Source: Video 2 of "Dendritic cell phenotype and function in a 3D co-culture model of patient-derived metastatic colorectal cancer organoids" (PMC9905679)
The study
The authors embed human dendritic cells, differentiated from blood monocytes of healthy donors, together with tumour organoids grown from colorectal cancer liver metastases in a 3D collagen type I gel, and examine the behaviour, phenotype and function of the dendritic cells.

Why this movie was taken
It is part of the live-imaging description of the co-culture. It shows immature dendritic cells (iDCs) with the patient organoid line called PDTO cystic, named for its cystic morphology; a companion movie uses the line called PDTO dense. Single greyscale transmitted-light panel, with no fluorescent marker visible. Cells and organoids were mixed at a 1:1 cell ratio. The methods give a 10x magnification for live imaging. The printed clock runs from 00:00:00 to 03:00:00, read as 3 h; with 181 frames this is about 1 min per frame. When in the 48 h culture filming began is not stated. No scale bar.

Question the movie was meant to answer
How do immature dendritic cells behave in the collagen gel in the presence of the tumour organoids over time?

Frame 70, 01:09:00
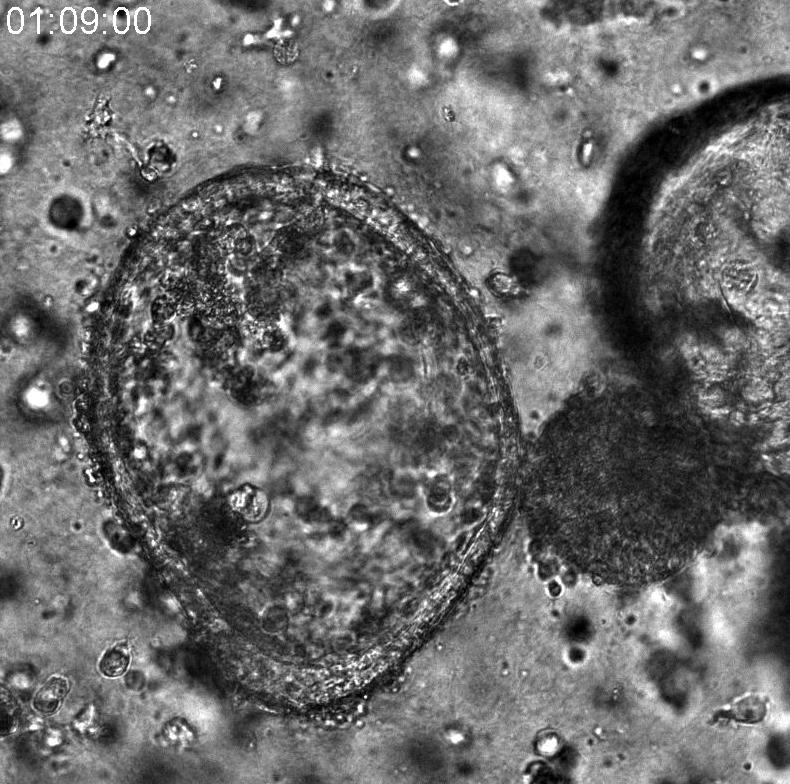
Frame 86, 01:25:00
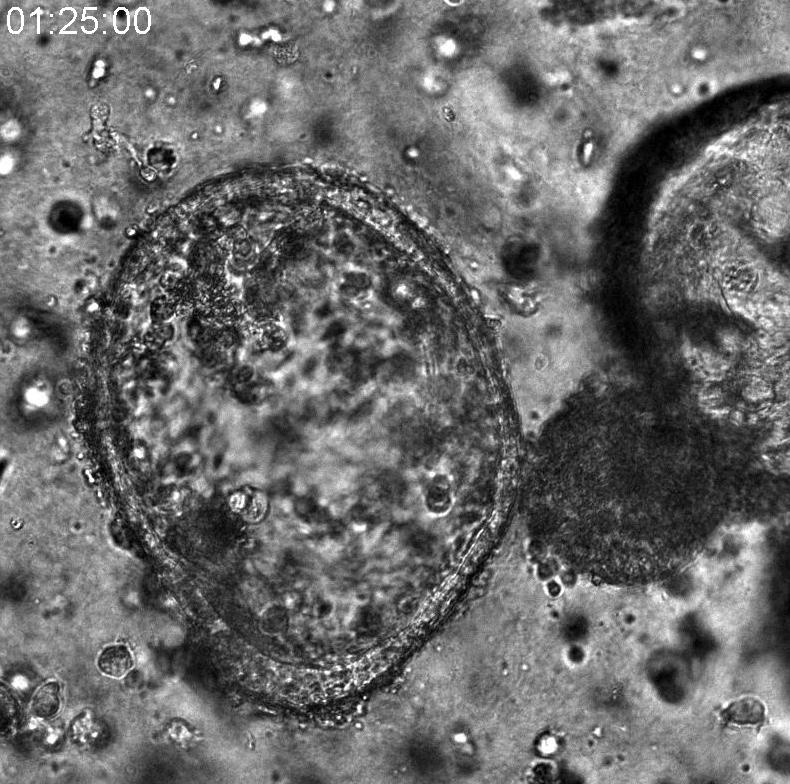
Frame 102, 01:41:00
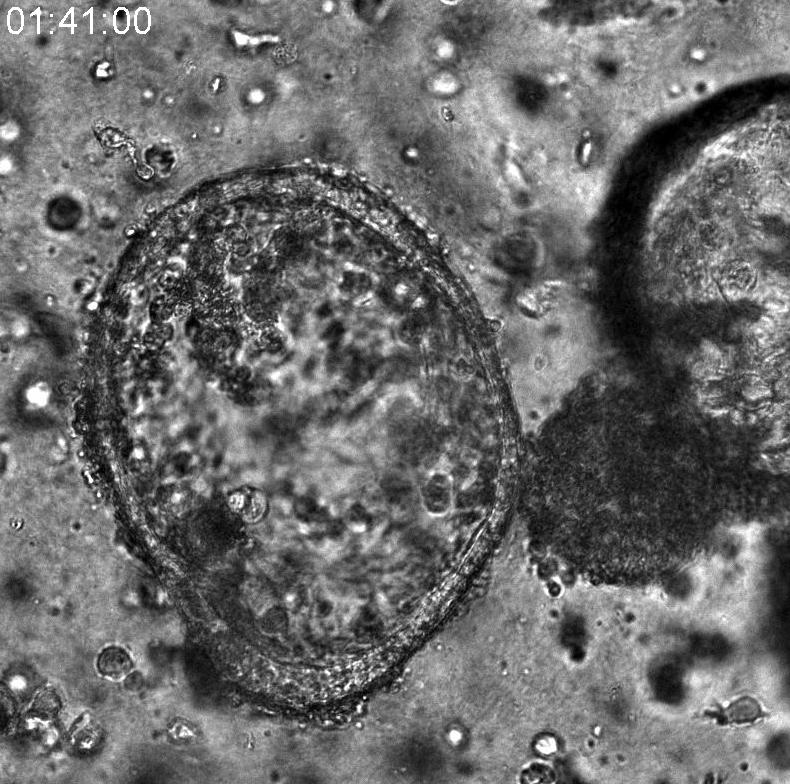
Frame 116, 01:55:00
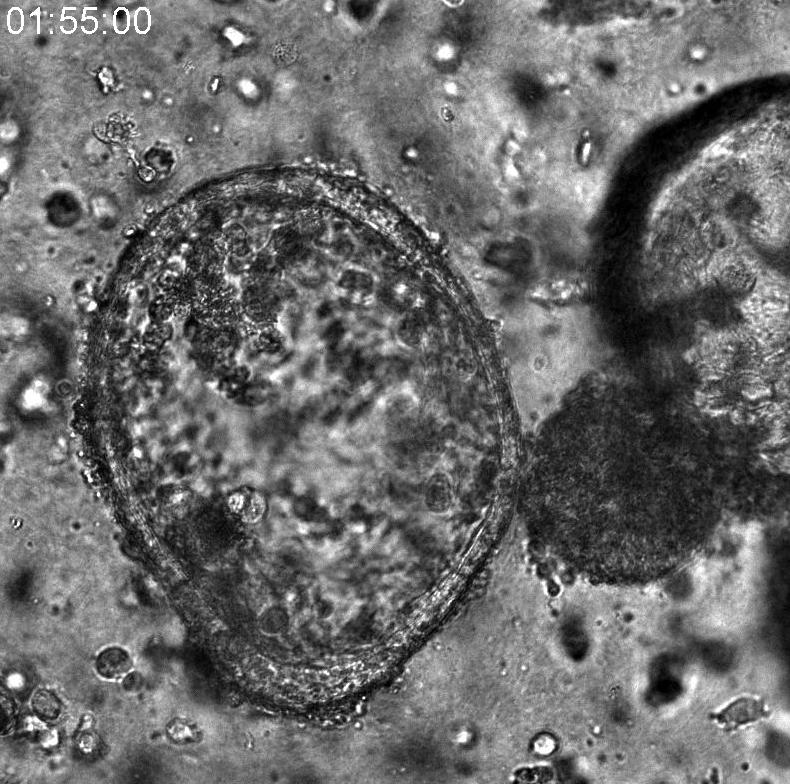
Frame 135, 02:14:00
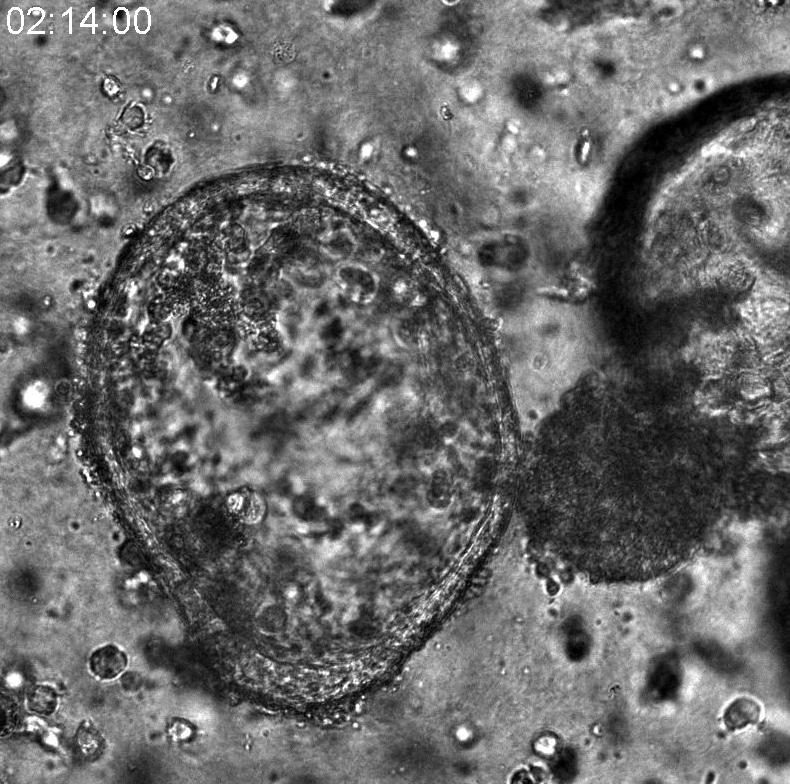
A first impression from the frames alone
A small round body that sat beside a cell for over an hour becomes part of one smooth oval: possible engulfment. Seen: from about frame 47 to frame 93 a dark cell and a smaller, bright-ringed round body lie end to end as two objects. By frame 98 the ring is weaker. At frames 102-103 the small body is dark and joined to the cell, and from frames 109-116 only one oval is visible, which persists to about frame 160. The notes mention the small body early on but not this merger. Established knowledge: immature dendritic cells are strongly phagocytic, and tumour organoids shed dead cells and fragments. Inference: this may be uptake of a tumour fragment or dead cell after prolonged contact, the function immature dendritic cells are expected to perform here. Retraction of the cell's own bleb, one object sliding over the other, or a focus change turning a bright ring dark would look similar. Nearby specks in the gel change less, which makes pure focus drift less likely but does not exclude it.

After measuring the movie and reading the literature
Apparent swallowing of a small body is unproven
In one film a small round body seems to melt into a neighbouring cell after about 100 minutes, but the two already looked joined earlier, the body stays where it was, and it stands out again by the end, so the film does not show the cell swallowing it.

What cannot be tested comes first: there is no label and no z-stack, so neither the identity nor the depth of the two bodies is known. The claim concerns one pair in one movie.

A small dark body with a bright rim lies at the lower end of a blurred dark cell below the opaque organoid. The first reader saw them become one oval between frames 88 and 116 and suggested uptake of a tumour fragment by an immature dendritic cell.

The change of outline is real. At frames 61-90 a saddle of about 70 grey levels separates the two; it falls to 29 at frames 96-100 and 15 at 109-116, the rim fades, and the outline stays smooth to about frame 160. No splice or whole-frame focus step coincides. Three of five nearby objects are stable, two change somewhat, so a small focus contribution remains possible.

What fails is the story of a separate object being taken in. First, the pair was already joined at frames 11-48, with a saddle of 13-27, as low as after the supposed merger. Second, in an unconstrained search the strongest dark blob stays at the same place in 37 of 37 sampled frames. This does not exclude a cell flowing over a fixed body, but shows no transport inward. Third, the oval does not last: from about frame 162 the outline is lobed, and at 173-181 a dark body lies beside a cleft. Here the numbers are weaker than the pictures: the saddle reaches only 26-28, and the blob response recovers partly, from 53-58 to 65-76, ending at 60-63. Also against my reading, the lower part widens from 12-15 to 20-24 px in place, as wrapping would give.

The best account is a changing overlap of a cell with its own lobe or with a smaller attached body; the cause is inferred. At about 0.6 um per pixel the upper part is ~19 um, close to the 20 um iDC of Fig. 1B; the lower is ~9 um. A nearby cluster of blurred cells also fuses from two outlines to one, though it does not re-separate in the count.

Reversible wrapping remains possible but unshown; aborted uptake is documented in zebrafish microglia (PMC9674339). The source paper already reports tumour uptake by these cells from fixed staining and flow cytometry, and its Fig. 2A shows this field with arrows on other cells. This event should not be used as live evidence of engulfment. A two-label confocal stack would settle it.

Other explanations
1. Completed engulfment of a tumour fragment or dead cell: ~5%. For: iDCs take up tumour material in this system; the outline becomes smooth for about an hour. Against: joined before, still at its place, visible as a distinct dark body late.
2. Partial, reversible wrapping of an attached body (aborted uptake): ~9%. For: widening around the body, then uncovering. Against: no cup or membrane seen; the earlier joined state at 11-48 needs a second such episode.
3. Extension and retraction of the cell's own lobe or bleb: part of the best explanation, roughly half of it. For: knob continuous with the cell at frames 11-48. Against: compact, ringed and stationary at 60-90.
4. Microscope focus change alone: ~6%. For: speck D and the halo of cell E change. Against: three other specks stable, no step in the whole frame.
5. Compression or display artefact: ~2%. Against: visible in consecutive raw crops.

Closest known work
Nearest: PMC9905679 (source; passages and figures opened): same system, reports tumour-fragment uptake by iDCs from fixed staining and flow; no live engulfment of this pair. Nothing established remains as new beyond it.
PMC9674339 (passages opened): zebrafish microglia, ~40% of phagocytic cups aborted, some releasing the target; like rival 2, but with labelled membranes and another cell type.
PMC1863425 (passages opened): human iDCs had engulfed apoptotic/necrotic melanoma cells by 6 h; identified cargo, electron microscopy.
PMC6139540 (passages opened): live imaging of human dendritic cell shape and movement; no tumour cargo.
PMC5936769 (search opening only): 3D migration of human iDCs.

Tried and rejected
Saddle script of a check: captured by a neighbouring dot at (614,555), replaced by a check, which does find the visible separation at frames 50-93. The lower-body position in a check came from a restricted window, so it is not used; the unconstrained search of a check replaces it. The 'lowest blob' summary in a check picks up weak gel texture below and is not used; I used the strongest blob of each sampled frame. Neighbouring cluster (x 640-712, y 640-728) as a control: 2 components at frames 36-44, 1 at 84-116 at all three thresholds, so it fuses; but it is still 1 component at 156-180, so my earlier statement that it clearly re-separates holds only by eye (lobed) and failed in the count. The merger count of a check is not a biological rate. Combined area was not used to argue uptake.

